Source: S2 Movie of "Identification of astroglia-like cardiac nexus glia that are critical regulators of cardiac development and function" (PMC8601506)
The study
The authors look for glia-like cells, marked by the gene gfap, in the hearts of zebrafish, mice and humans. In zebrafish they ask where these cells come from, which genes control their formation, and what they do in the heart. One gene tested is metrn, which encodes Meteorin, a protein already linked to astrocyte differentiation.

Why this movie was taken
It belongs to a set comparing live hearts of wild-type, metrn+/− and metrn−/− larvae. This one is metrn+/−: one copy of the gene carries a 4-bp CRISPR deletion. According to the methods, larvae were filmed at 6 days postfertilization, mounted ventrally in low-melting agar, without anaesthetic, in bright-field on a spinning disc confocal. It is a single grey-scale view; no fluorescent marker is shown. Capture was 30 frames per second; the methods give 1-minute recordings, but the file has many repeated frames, so its real time span is uncertain. No clock, scale bar or labels are visible in the frames supplied.

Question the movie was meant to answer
How does the heart beat, in rate and rhythm, in a larva with one mutant copy of metrn?

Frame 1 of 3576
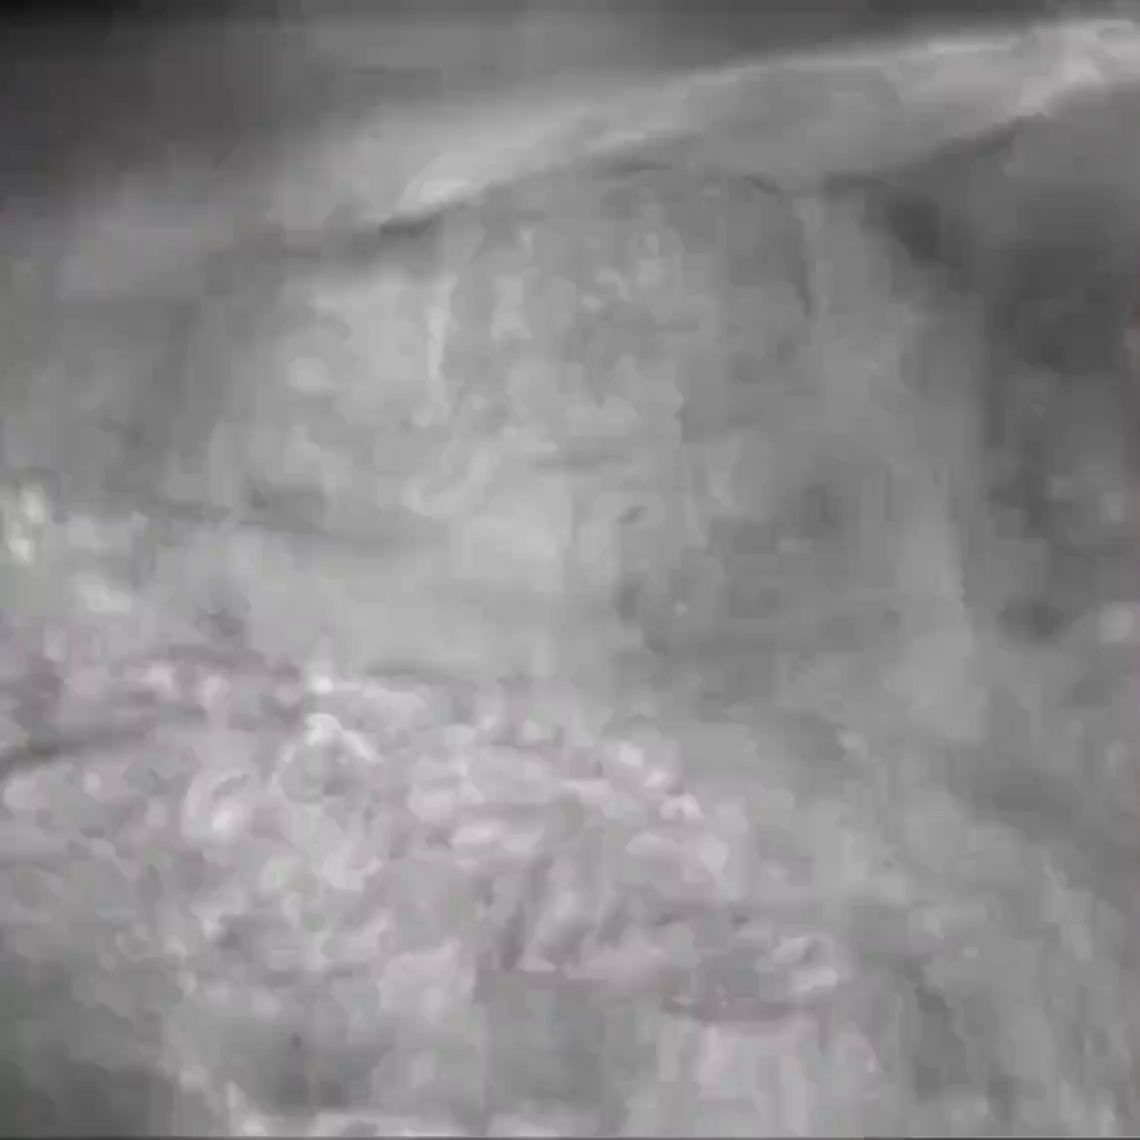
The heart of a 6-day zebrafish larva lies here in its pericardial cavity, just under the thin ventral body wall, and it is a two-chambered pump. From other work, pacemaker cells where the veins enter the atrium fire spontaneously. The impulse crosses the atrium, is delayed at the atrioventricular canal so the ventricle can fill, then spreads through the ventricular muscle, which ejects blood into the outflow tract. Autonomic nerves are only beginning to adjust this rhythm at about this age, and glia may influence that control.

Meteorin is a secreted protein tied to astrocyte differentiation, so the experiment asks whether losing one working copy of metrn, and perhaps some of the heart's glia-like cells, alters rate or rhythm. Bright-field shows no glia, so only the beat can report on them.

One chamber, probably the ventricle, lies against the body wall with a thin curved margin and a mottled interior without a clear lumen. The darker area beside it is probably the atrium holding blood. That pairing suits a contracted ventricle, but a single heavily compressed frame cannot give the rate or regularity of the beat. The coarse, granular tissue beyond the cavity is probably yolk remnant, liver or gut.

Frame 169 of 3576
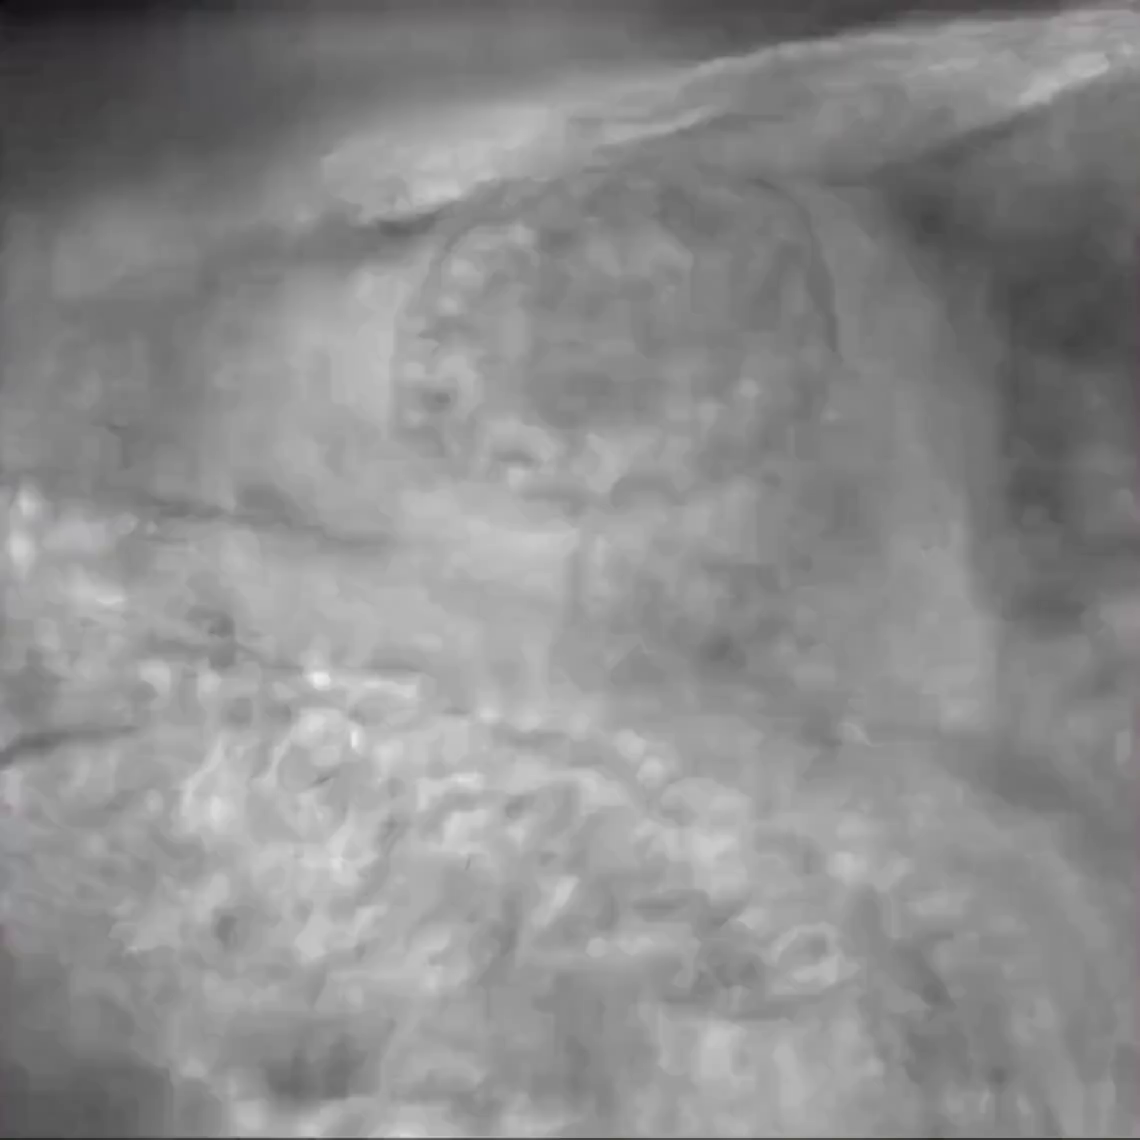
The ventricle is beating steadily and is now wide, probably just starting to eject: lumps line its inner margin around a smoother centre while the atrium beside it is regaining blood. The lumps are probably trabeculae, the muscle ridges known to line the ventricle by this age.

The ventricle filled and emptied about eight or nine times over this stretch, roughly once every 19 file frames. If the file spans the one-minute recording in the methods, that is about three beats a second. The atrium was broad and dark whenever the ventricle was compact (79, 139), which suggests that the atrial impulse reaches the ventricle. At 85 a smooth pale band ringed an opening lumen, between the compact state at 79 and a wider one at 91, as expected when the wall moves outward in filling.

One stretch stands out: the ventricle was compact at 43, 49, 55 and 61, long enough for a relaxation to be missing. A repeated image just before it makes a capture stutter likely, but a brief pause cannot be excluded. One metrn copy thus permits a fast, coordinated heartbeat.

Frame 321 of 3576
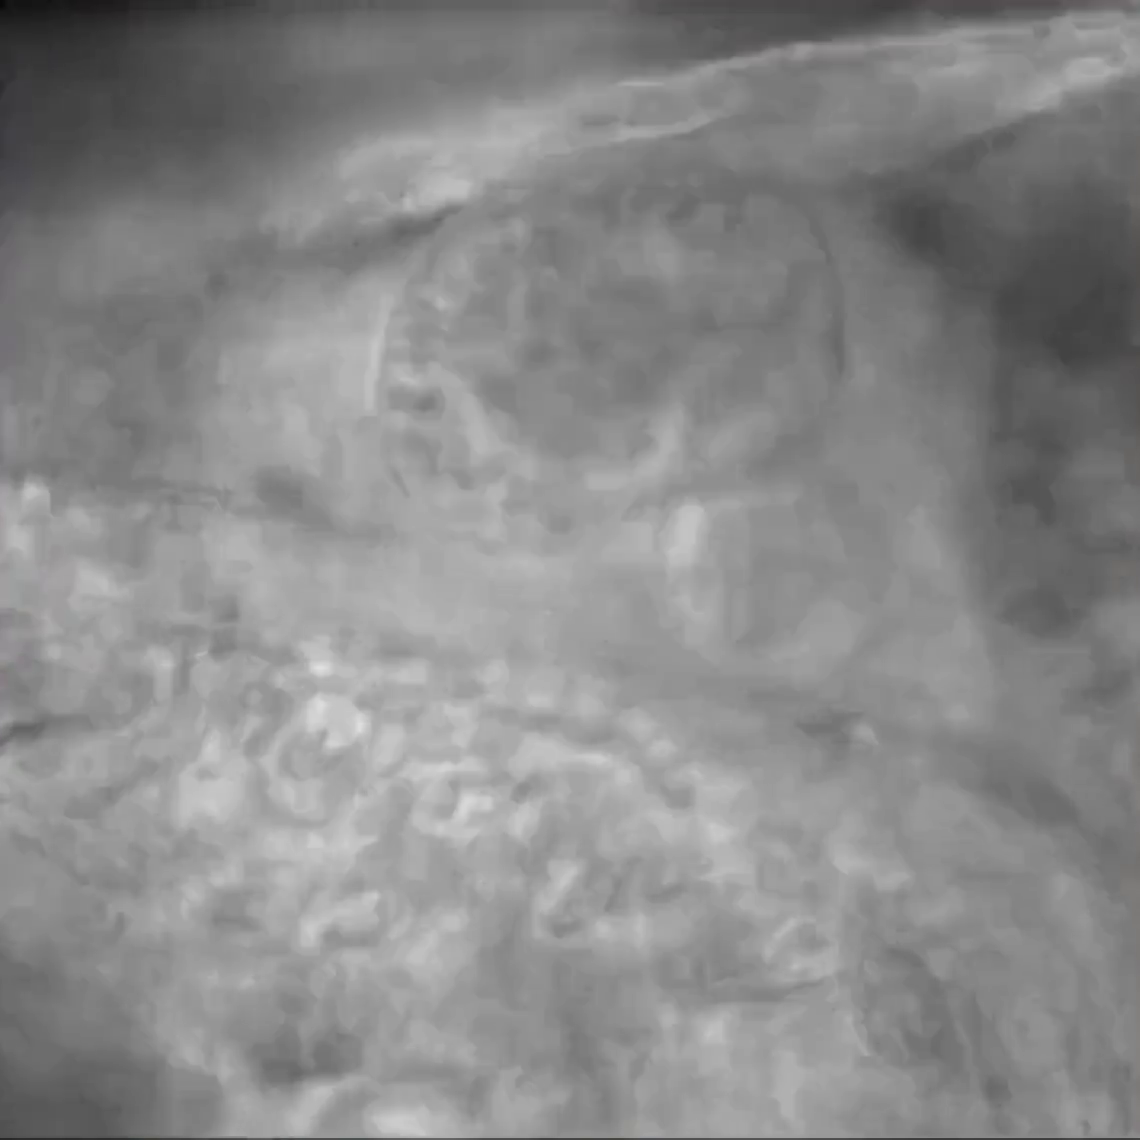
The atrium has now emptied into the ventricle, so the heart is near the end of ventricular filling. The ventricle is the widest seen so far, with a thin outer wall and a smooth, darker, probably blood-filled lumen. Beside it the atrium has shrunk to a small sac with a thick pale edge, as expected when its thin muscle sheet shortens and bunches up.

The opposite phase occurred near frame 220: the ventricle was compact and crowded with folded muscle while the atrium was round, dark and full. This exchange strengthens the earlier identification of the atrium and suggests that the atrial impulse reaches the ventricle. The pale strands between the chambers may be atrioventricular canal or valve tissue, but no leaflet motion is resolved.

The exchange repeated nearly eight times in this stretch at the earlier spacing, about one beat every 19 file frames, or near three a second if the file lasts one minute. Full and compact ventricles kept alternating without a long hold in either state, so no skipped beat is apparent here with one metrn copy.

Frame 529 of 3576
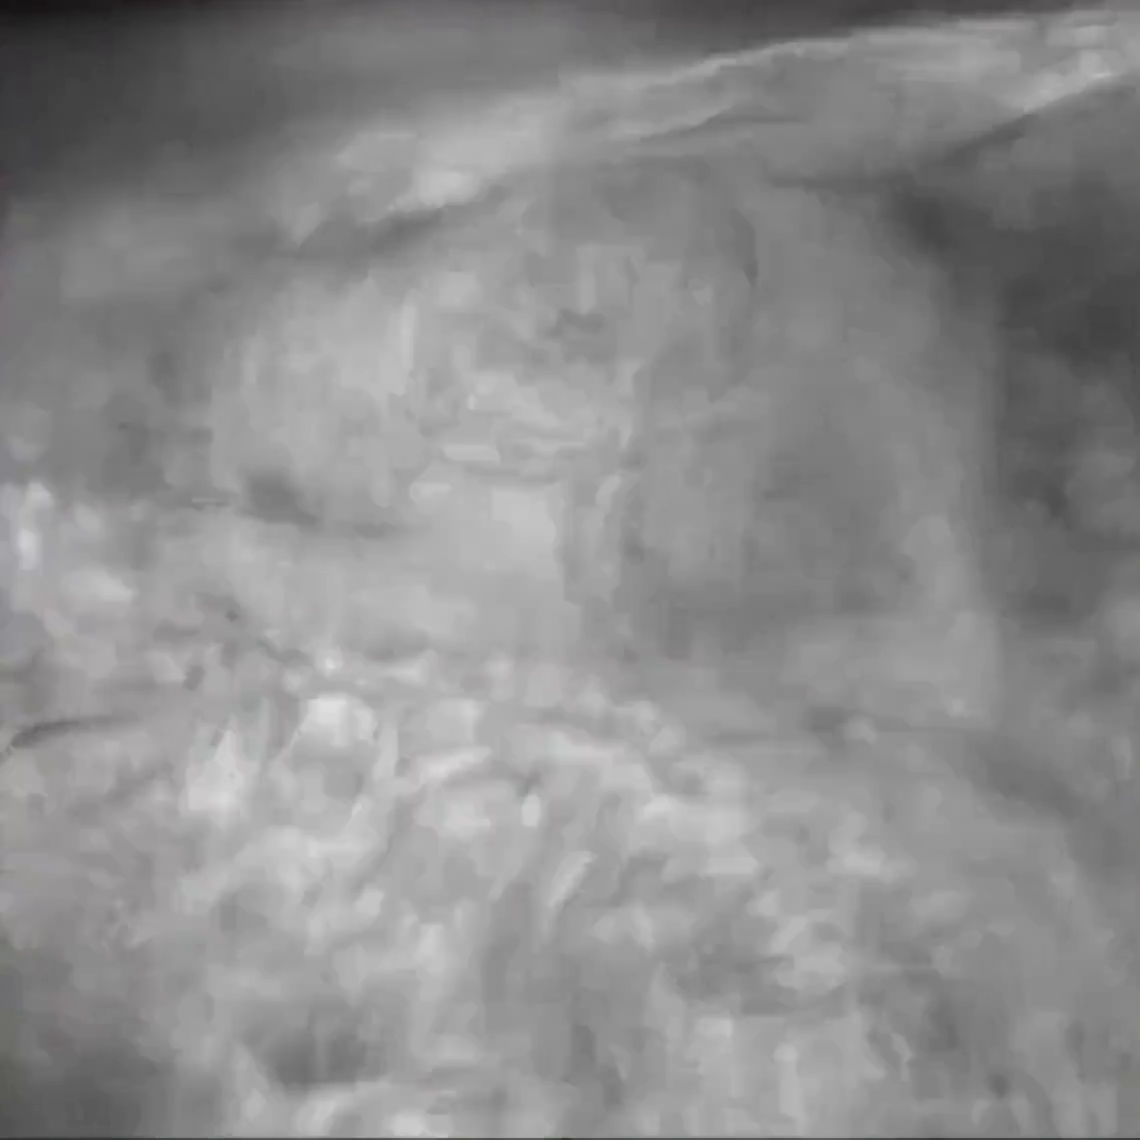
The ventricle has contracted again and the atrium is filling, the reverse of the phase in frame 321. The ventricle is now compact, with a mottled, folded interior where muscle walls and trabeculae have probably crowded together and squeezed the lumen. The atrium has expanded into a broad, darker, probably blood-filled sac occupying the space the ventricle gave up. In a confined pericardial cavity, the shrinking ventricle may help draw venous blood into the relaxed atrium; in other fish hearts, ventricular ejection aids atrial filling this way.

Between these views about eleven beats passed, with the ventricle compact near 355, full near 493 and cycling throughout. The pairing of one full chamber with one small one at the extremes supports working atrioventricular conduction with one metrn copy.

The ventricle then looked compact in every view from 505 to 529, about 24 frames, longer than a whole beat. The image at 505 is repeated at 511, so a capture stutter probably hid a relaxation. A single late or missing beat would look the same, and these views cannot tell the two apart.

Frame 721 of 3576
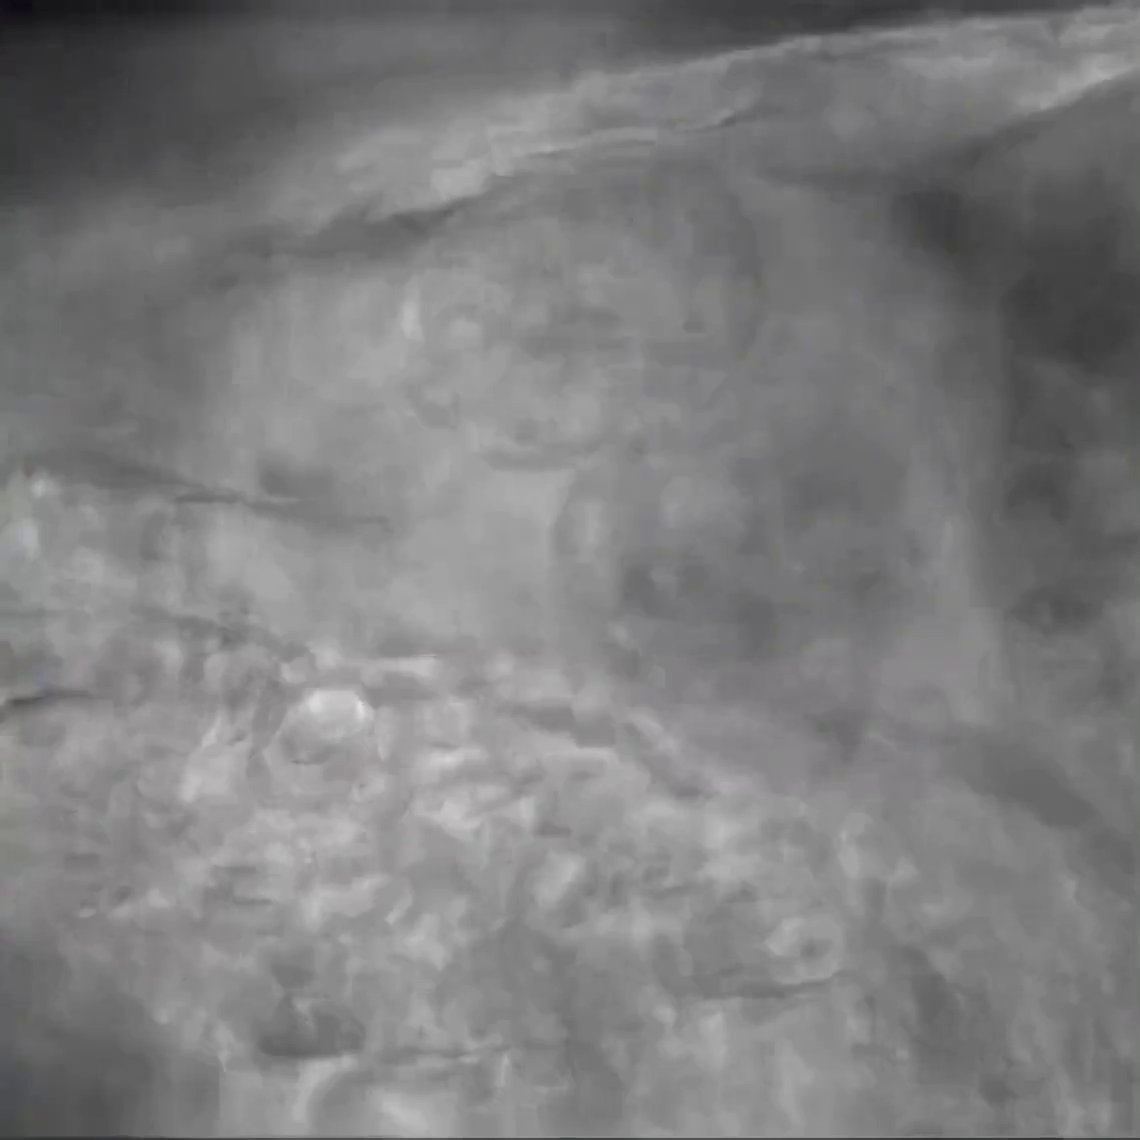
The ventricle has ejected again and the atrium has refilled, returning the heart almost to its phase in frame 529. The ventricle is small with indistinct, crowded muscle, while the atrium is broad and dark with blood. About ten beats passed in between, evenly spaced at the same 19 or so file frames, so the return to one phase after 192 frames reflects close to a whole number of beats.

The intermediate views belong to ejection. Near 559 and 655 the ventricle was partly open beside a sizable atrium, each time just after it had been wide (553, 649). The atrium therefore takes in blood while the ventricle is still emptying, and both chambers hold blood at once.

The viscera shifted in nearly every view of a full ventricle here, but also in some with a compact one. The beat may tug on them, although another movement nearly in step with it would look similar.

The regular spacing supports steady pacemaker timing with one metrn copy. A single blocked ventricular beat under a steady atrial rhythm would show as a ventricle held open, and none is seen in this stretch.

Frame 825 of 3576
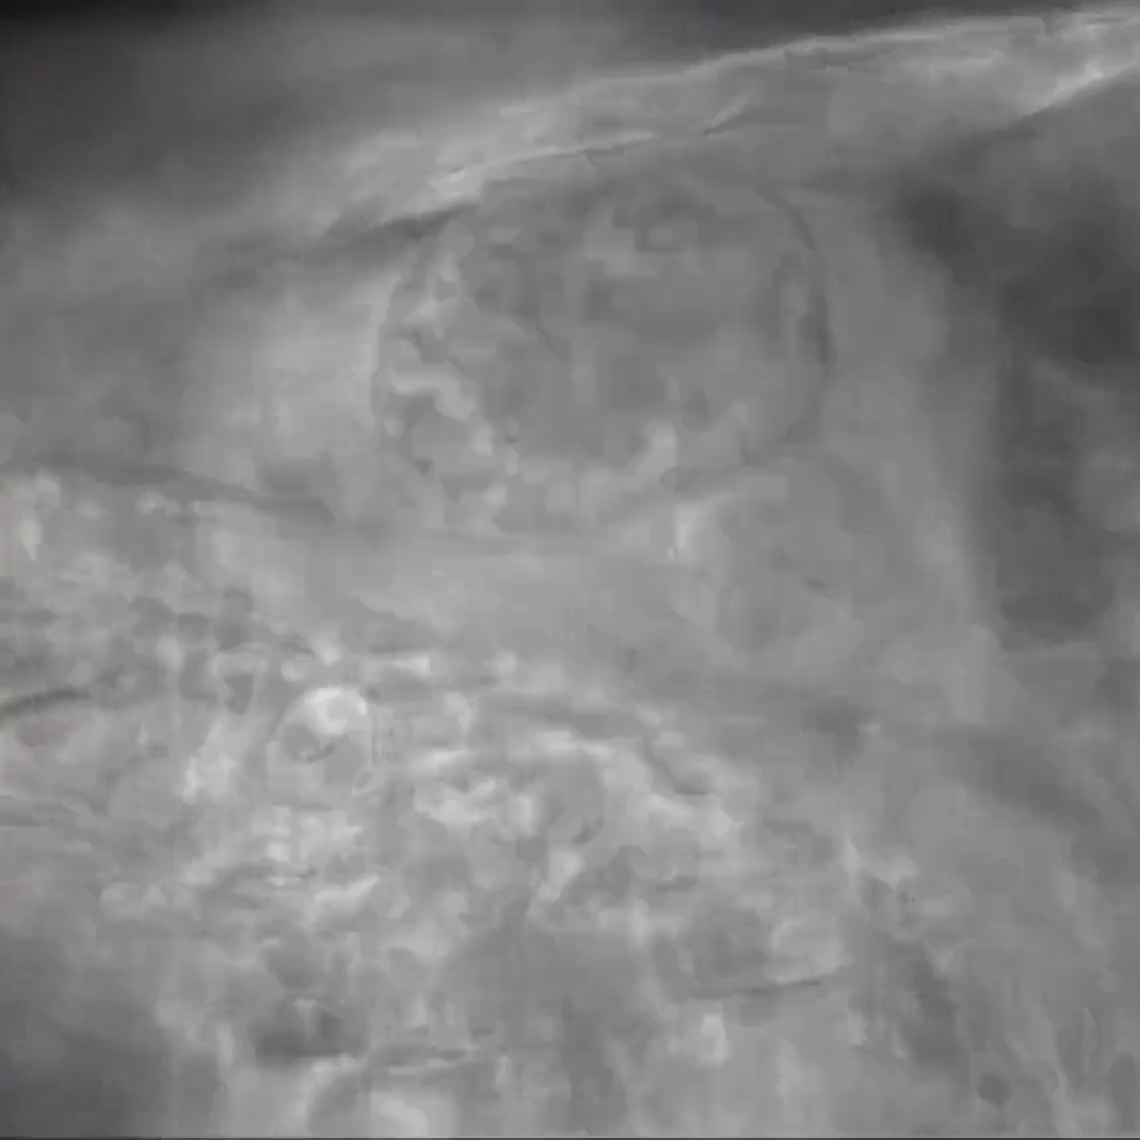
The ventricle has filled again and the atrium has emptied into it, so the heart is back near end-diastole, the opposite phase from frame 721. About five beats passed. The ventricle ejected into a compact, folded chamber while the atrium refilled dark with blood (793), was full beside an atrium shrunken to a small, pale-edged sac by 805, then ejected once more (811 to 817) before the present filling. This exchange again supports atrioventricular conduction.

The ventricle looked open in every view from 763 to 787, slightly longer than a beat. The image at 769 is repeated at 775, and the smooth, thick-rimmed lumen at 781 is the look of a ventricle reopening, so a contraction was probably hidden there. One blocked beat cannot be ruled out.

With the ventricle stretched, muscle ridges stand out mostly along the wall away from the atrium, while the opposite wall is thin and smooth. In other zebrafish work, early trabeculae lie mostly on the ventricle's outer curvature (PMC8916774), so this is probably that side. Beat spacing otherwise stays steady with one metrn copy.

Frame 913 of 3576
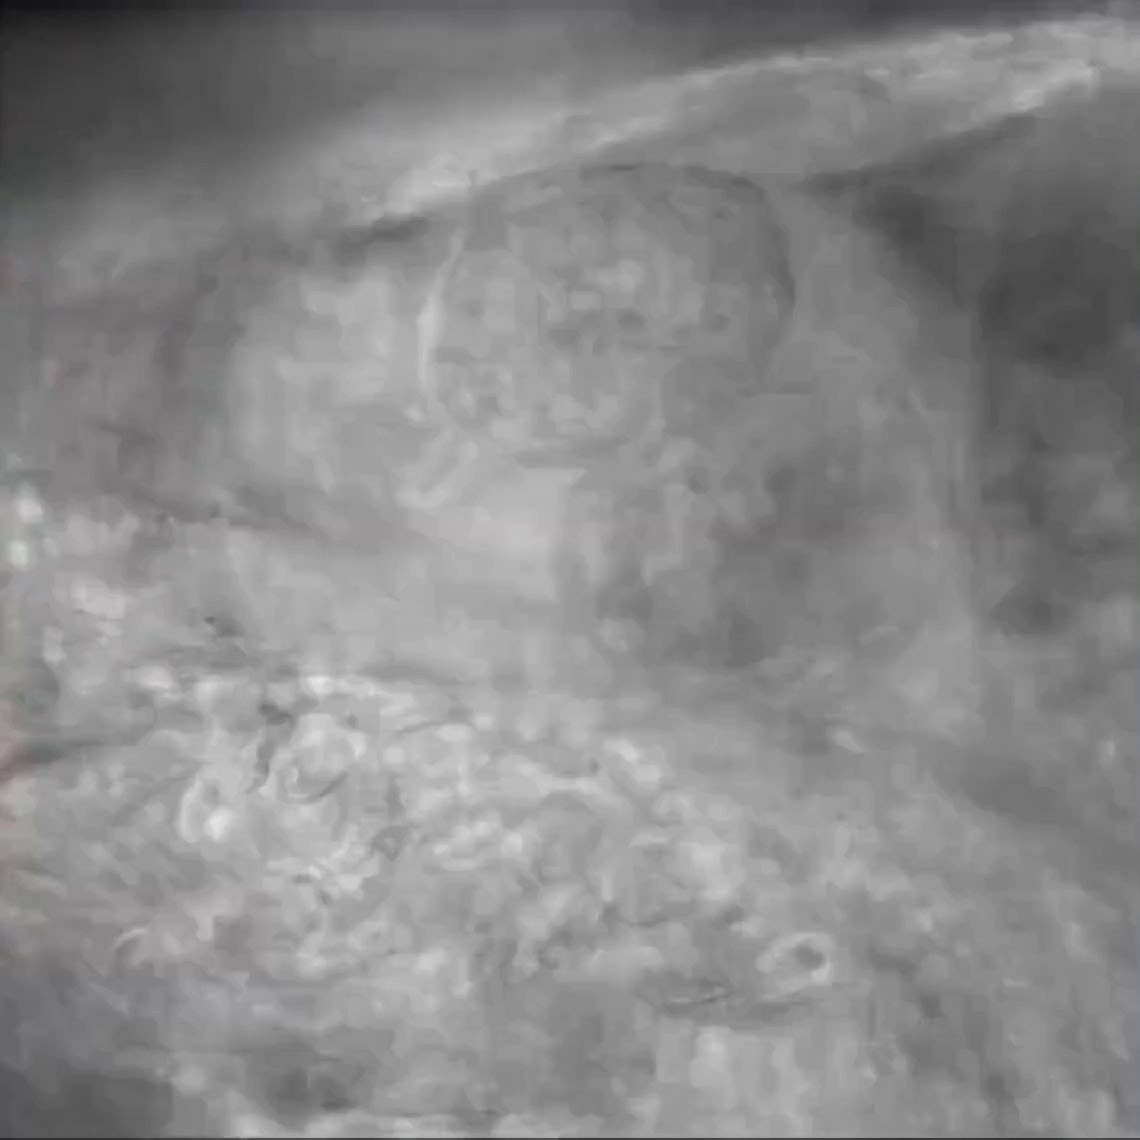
The ventricle has ejected again and the atrium has refilled. Nearly five beats fit in this interval. The ventricle was full beside a collapsed atrium at 841, 859 and 901, and compact beside a broad, blood-dark atrium at 835, 853, 871 and 895 and again now.

The order within a beat can be followed. At 871 the ventricle was compact; at 877 a smooth, thick-rimmed lumen was opening; by 883 the ventricle was already narrowing again, with trabeculae around its lumen, while the atrium darkened. A compact ventricle at 895 came before the collapsed atrium and full ventricle at 901. The view at 883 is thus ejection with atrial refilling, not a pause of early filling before atrial contraction.

A short pale ridge stands at the junction of the chambers whenever the ventricle is full (841 and 901). It is probably atrioventricular canal or valve tissue, squeezed into view as the atrium shortens, but no leaflet opening is resolved.

States recur about 58 to 59 frames apart because that span holds three beats. The ejections look alike, with no visible sign of atrioventricular block with one metrn copy.

